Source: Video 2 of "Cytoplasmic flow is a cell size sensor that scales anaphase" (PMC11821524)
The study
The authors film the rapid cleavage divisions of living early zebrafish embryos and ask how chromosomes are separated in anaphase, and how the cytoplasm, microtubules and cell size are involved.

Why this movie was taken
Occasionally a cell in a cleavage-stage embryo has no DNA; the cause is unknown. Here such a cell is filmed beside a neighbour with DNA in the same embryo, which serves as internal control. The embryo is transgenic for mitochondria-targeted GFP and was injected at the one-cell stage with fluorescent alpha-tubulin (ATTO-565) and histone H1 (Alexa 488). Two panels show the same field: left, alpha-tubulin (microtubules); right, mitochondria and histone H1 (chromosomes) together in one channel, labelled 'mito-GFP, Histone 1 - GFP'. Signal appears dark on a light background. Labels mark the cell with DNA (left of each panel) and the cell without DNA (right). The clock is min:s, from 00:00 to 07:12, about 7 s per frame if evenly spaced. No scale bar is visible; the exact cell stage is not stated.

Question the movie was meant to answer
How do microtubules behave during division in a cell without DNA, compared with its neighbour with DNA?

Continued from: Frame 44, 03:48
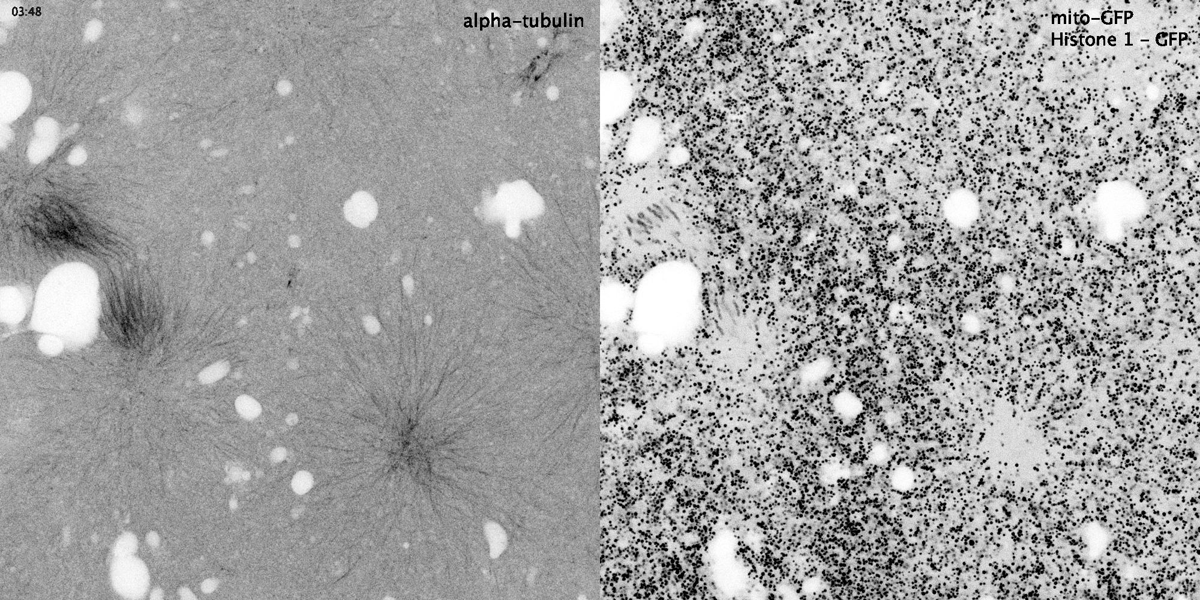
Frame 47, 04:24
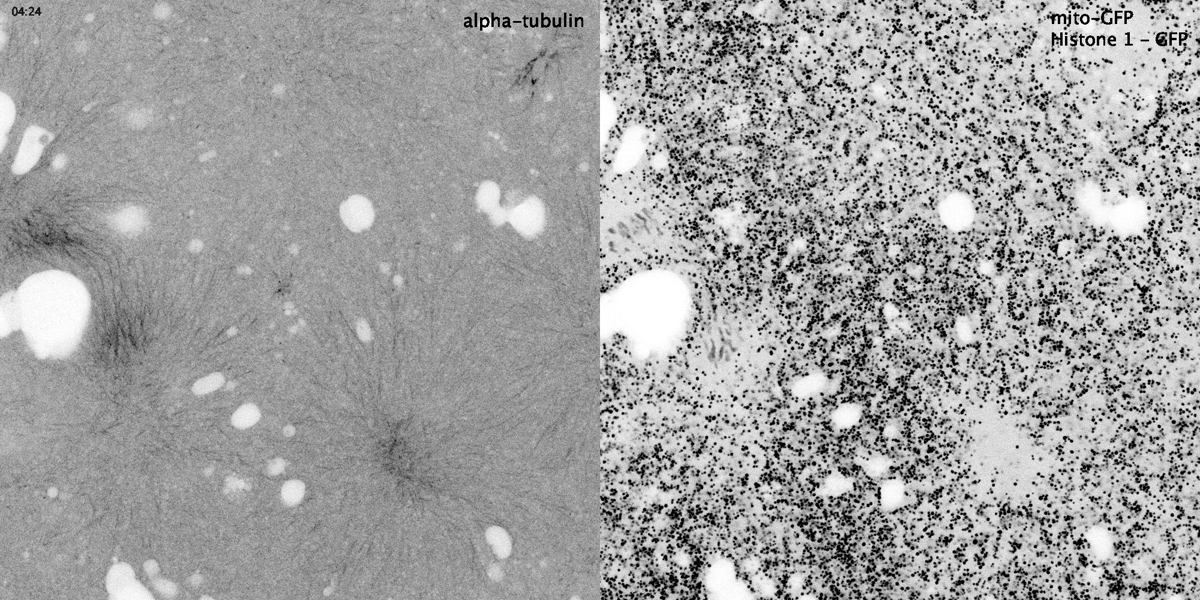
The cell with DNA is moving into later anaphase, dismantling its dense half-spindles while its asters keep growing. The two histone H1-marked chromatid sets move still farther apart, and the far set, nearer the DNA-free cell, gathers toward its pole with arms trailing behind. The bundles beside each set fade steadily into looser, curved microtubules, probably as kinetochore fibres shorten and disassemble, although the tilted spindle may also be leaving this plane. Mitochondria thin out over a wider area around the far pole, suggesting that the expanding aster is reorganizing the cytoplasm.

The better-seen DNA-free aster undergoes a parallel change: its core becomes paler, stretches and shows a first hint of two densities, while long, sparse microtubules persist far from it. This supports the idea of a mitotic-style aster converting to an interphase-like one without chromatin, and its centrosome may be starting to split. Its centre moves away from its partner, and the two are now roughly a quarter farther apart than at 02:12. Mitochondria and yolk granules beyond the aster move outward with it while cytoplasm between the asters hardly moves, so this is not simple drift of the whole cell; large asters and organelles can move together (PMC7759381). A tiny tubulin focus between the cells becomes star-like, perhaps nucleating microtubules locally, but its origin is unclear.

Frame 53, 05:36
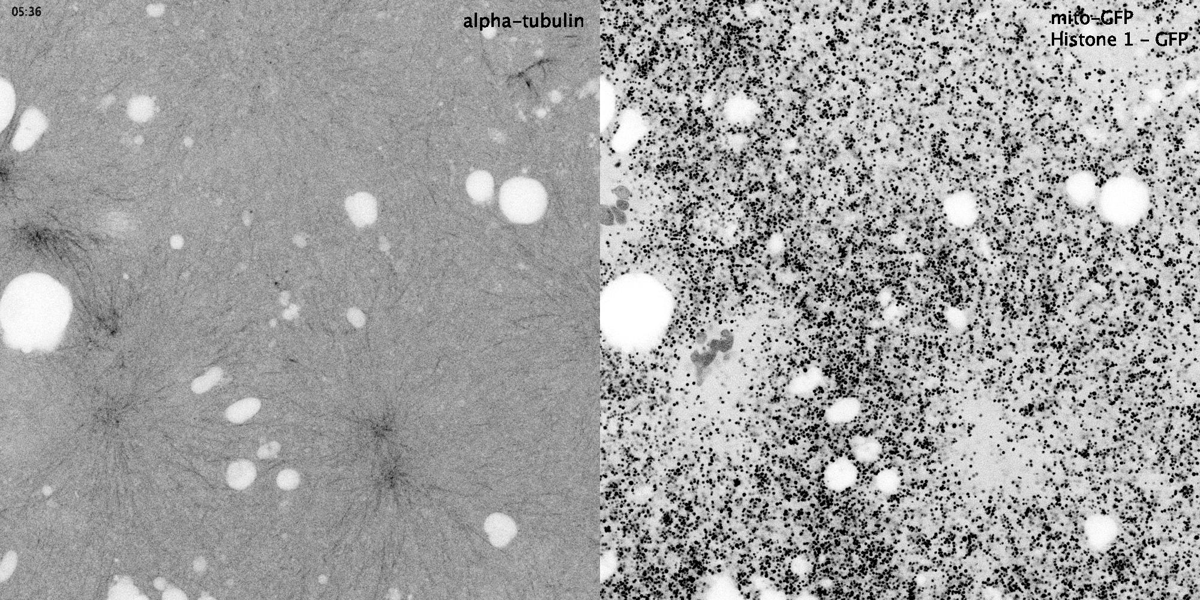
The cell with DNA is moving from anaphase into telophase and beginning to rebuild its nuclei. The histone H1-marked chromatids gather, their trailing arms shorten, and both sets become smooth, rounded lobes that enlarge and merge. These are probably karyomeres, small nuclei formed around single or grouped chromosomes that fuse later in zebrafish cleavage, though no envelope marker confirms this. The dense half-spindles dissolve, leaving short tufts on the midzone side of the chromatin, while the far aster's centre becomes clearly radial and its mitochondria-poor zone widens.

In the cell without DNA, the aster's stretched centre resolves by about 04:36 into two neighbouring foci, which sharpen and move steadily apart, widening their spacing by about a third. The centrosome has probably split into daughters for the next cycle, without chromatin or a nucleus; the steady widening makes a change of focus alone unlikely. The pair lies roughly at right angles to the line joining the two parent asters, as expected if the next cleavage is to turn by a right angle. Dense mitochondria remain between the two cells' asters. The star-like tubulin focus soon shrinks to a speck, so it was not a lasting aster.

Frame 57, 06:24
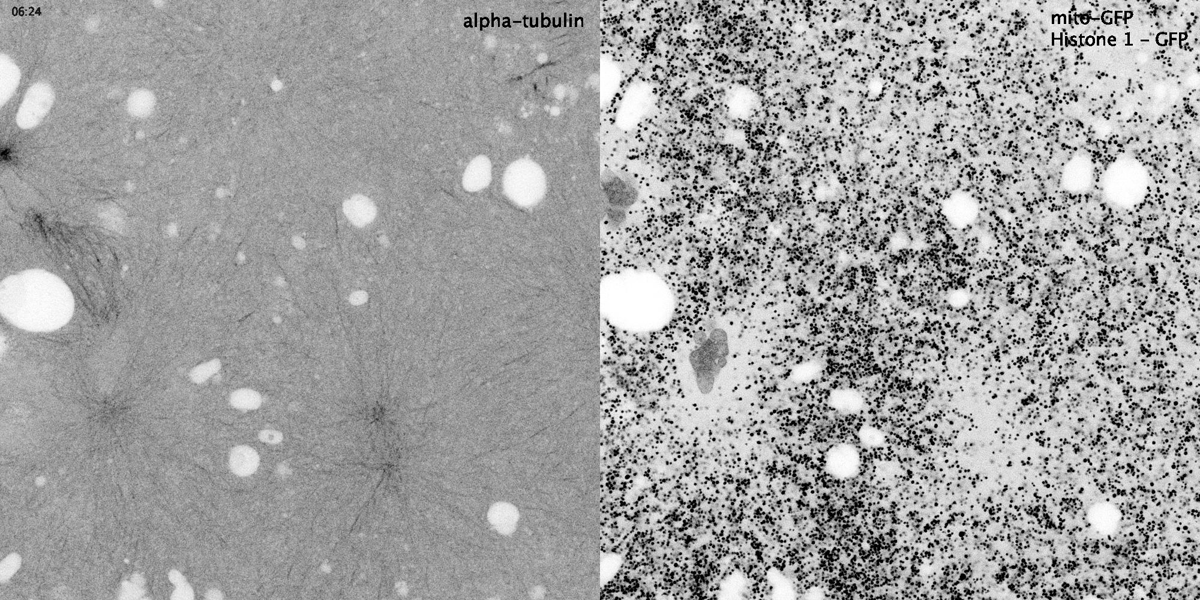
The cell with DNA is rebuilding its nuclei while its neighbour's centrosome pair separates without one. The histone H1-marked lobes swell and merge within seconds, until most of the far set is one larger, paler, lobed body with a few rounded lobes still attached. This supports the karyomere interpretation: chromatin is probably decondensing as nuclear import expands the compartments and their membranes fuse. A faint tubulin-poor patch at this nucleus fits exclusion by a new envelope.

Between the two nuclei, curved parallel microtubules become longer and denser. They are probably central-spindle bundles, so the earlier bare middle may have been partly a matter of focal plane. No furrow is visible yet.

In the cell without DNA, the two neighbouring foci move modestly farther apart, by about a sixth, each with its own radiating microtubules. This strengthens the case for centrosome separation without a nucleus or chromatin, probably by forces between the asters or pulling from the cytoplasm. In enucleated worm embryos too, centrosomes space out without chromosomes, by a dynein-dependent mechanism (PMC10627822). Their mitochondria-poor zone persists.

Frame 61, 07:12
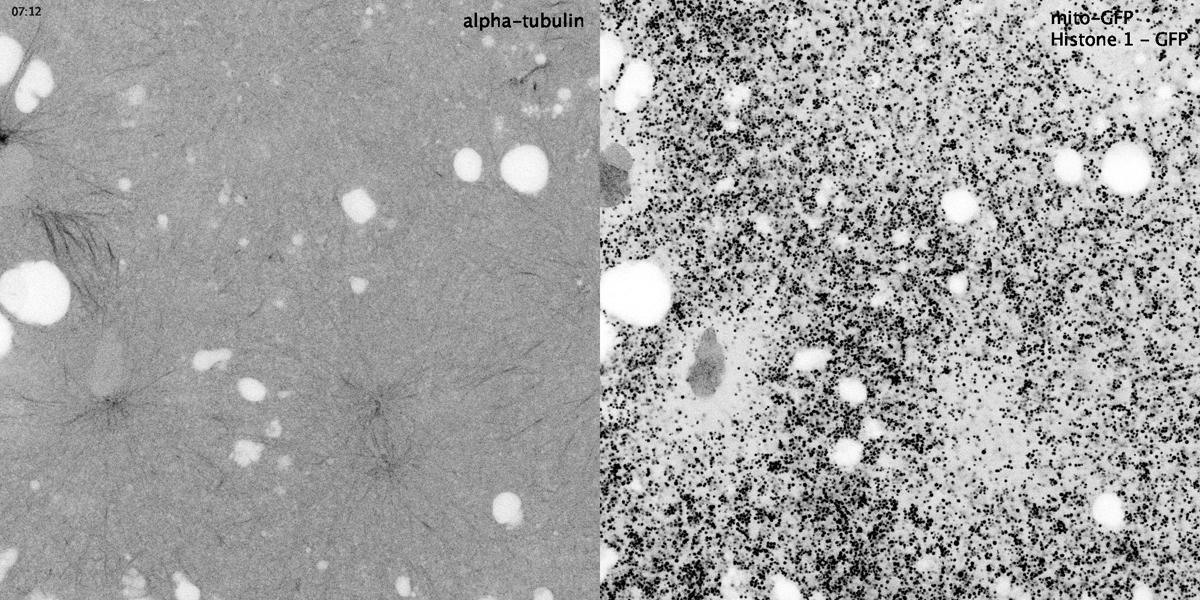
The cell with DNA is completing its nuclei while its neighbour reaches the same stage with centrosomes alone. The remaining histone H1-marked lobes merge into the nucleus nearer the DNA-free cell, leaving it smooth and tapered toward the midzone, and the other nucleus, partly out of view, also becomes rounder. Both now exclude tubulin clearly, strengthening the case for sealed envelopes and karyomere fusion. A compact centrosome sits at the outer end of each nucleus. Between the nuclei, the parallel microtubules resolve into fewer, more distinct bundles, perhaps as crosslinkers consolidate the central spindle, though focus may contribute. No furrow is visible in either cell.

The DNA-free foci keep about the same spacing, so their separation has paused or is too slow to detect here; curved microtubules fill the space between them. Across the movie, aster growth, aster separation, remodelling and apparent centrosome splitting proceeded without chromatin, broadly in step with the neighbour, whereas a bundled spindle and central-spindle bundles appeared only in the cell with DNA. This supports cytoplasmic timing of asters, with chromosomes probably needed for spindle assembly.

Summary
A cytoplasmic cycle, probably the Cdk1 oscillator, sets the timing in these large blastomeres, centrosomes build the asters, and chromosomes add a spindle. Until about 01:36 the cell with DNA holds one histone H1-marked chromosome group inside a dense bundled spindle, while the other cell maintains two short, separate asters. From about 02:00 astral microtubules lengthen in both cells, probably as Cdk1 activity falls, although a focal-plane change at 02:12 hides the growth rate. Chromatids are visibly parted by 02:36 and continue moving apart through 04:24, by approaching the poles and by separation of the poles, as the half-spindles thin and asters spread through both cells. The DNA-free asters move apart over the same period. By 05:36 the chromatids form rounded lobes, probably karyomeres. These merge into tubulin-excluding nuclei by 07:12, with microtubule bundles between them. Meanwhile the DNA-free aster loses its dense core and, by about 04:36, resolves into two foci that move apart until about 06:24. No furrow is visible in either cell.

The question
Microtubules in the cell without DNA follow much of the neighbour's cycle, but as asters only. They stay short during the neighbour's metaphase (00:00–01:36), lengthen around its anaphase onset (02:00–02:36), fill the cytoplasm (04:24) and reorganize around two foci (04:36–07:12). Between 02:12 and 04:24 the two asters also move roughly a quarter farther apart, and the neighbour's poles separate by a similar fraction while both can be followed (to 03:48). The partner's centre lies at or beyond the edge of view, so its place is inferred from its converging microtubules. In the authors' Supplementary Video 3, two asters in a cell without DNA likewise separate without a spindle. No bundled spindle joins the asters at any time, and no central-spindle bundles appear. The movie answers clearly that aster growth and remodelling do not need chromosomes, and indicates that aster separation does not either. The need of chromosomes for a spindle is only partly answered: this is one cell in one plane.

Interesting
1. By 07:12 the DNA-free centrosome has resolved into two well-spaced foci, while each of the neighbour's centrosomes still looks like one compact focus on its nucleus. Nuclear attachment might restrain separation, or the cycles may differ slightly. Confidence is low to moderate, since focus could hide a pair. Three-dimensional imaging of a centriole marker in many cells would test this.

2. The mitochondria-poor zone around the DNA-free aster widens while its dense tubulin core fades (about 03:00–04:24) and then persists to 07:12. Outward co-movement of organelles with the aster, as seen in frog egg extract (PMC7759381), or another excluding structure, such as endoplasmic reticulum, could maintain the zone. The pattern is clear, its cause unknown. Imaging endoplasmic reticulum, inhibiting dynein or kinesin-1, or locally depolymerizing microtubules would separate these ideas.

3. A small cluster of short tubulin bundles persists far from the asters, within a mitochondria-poor area, and changes form: dense paired rows of bundles (02:12–03:48) give way to one thin, branched line (from about 04:48). It could be a remnant of an earlier division, such as midzone or furrow microtubules being cleared, or a polar body. Confidence in its identity is low. Midbody, membrane and DNA markers, with imaging from the previous cycle, would identify it.

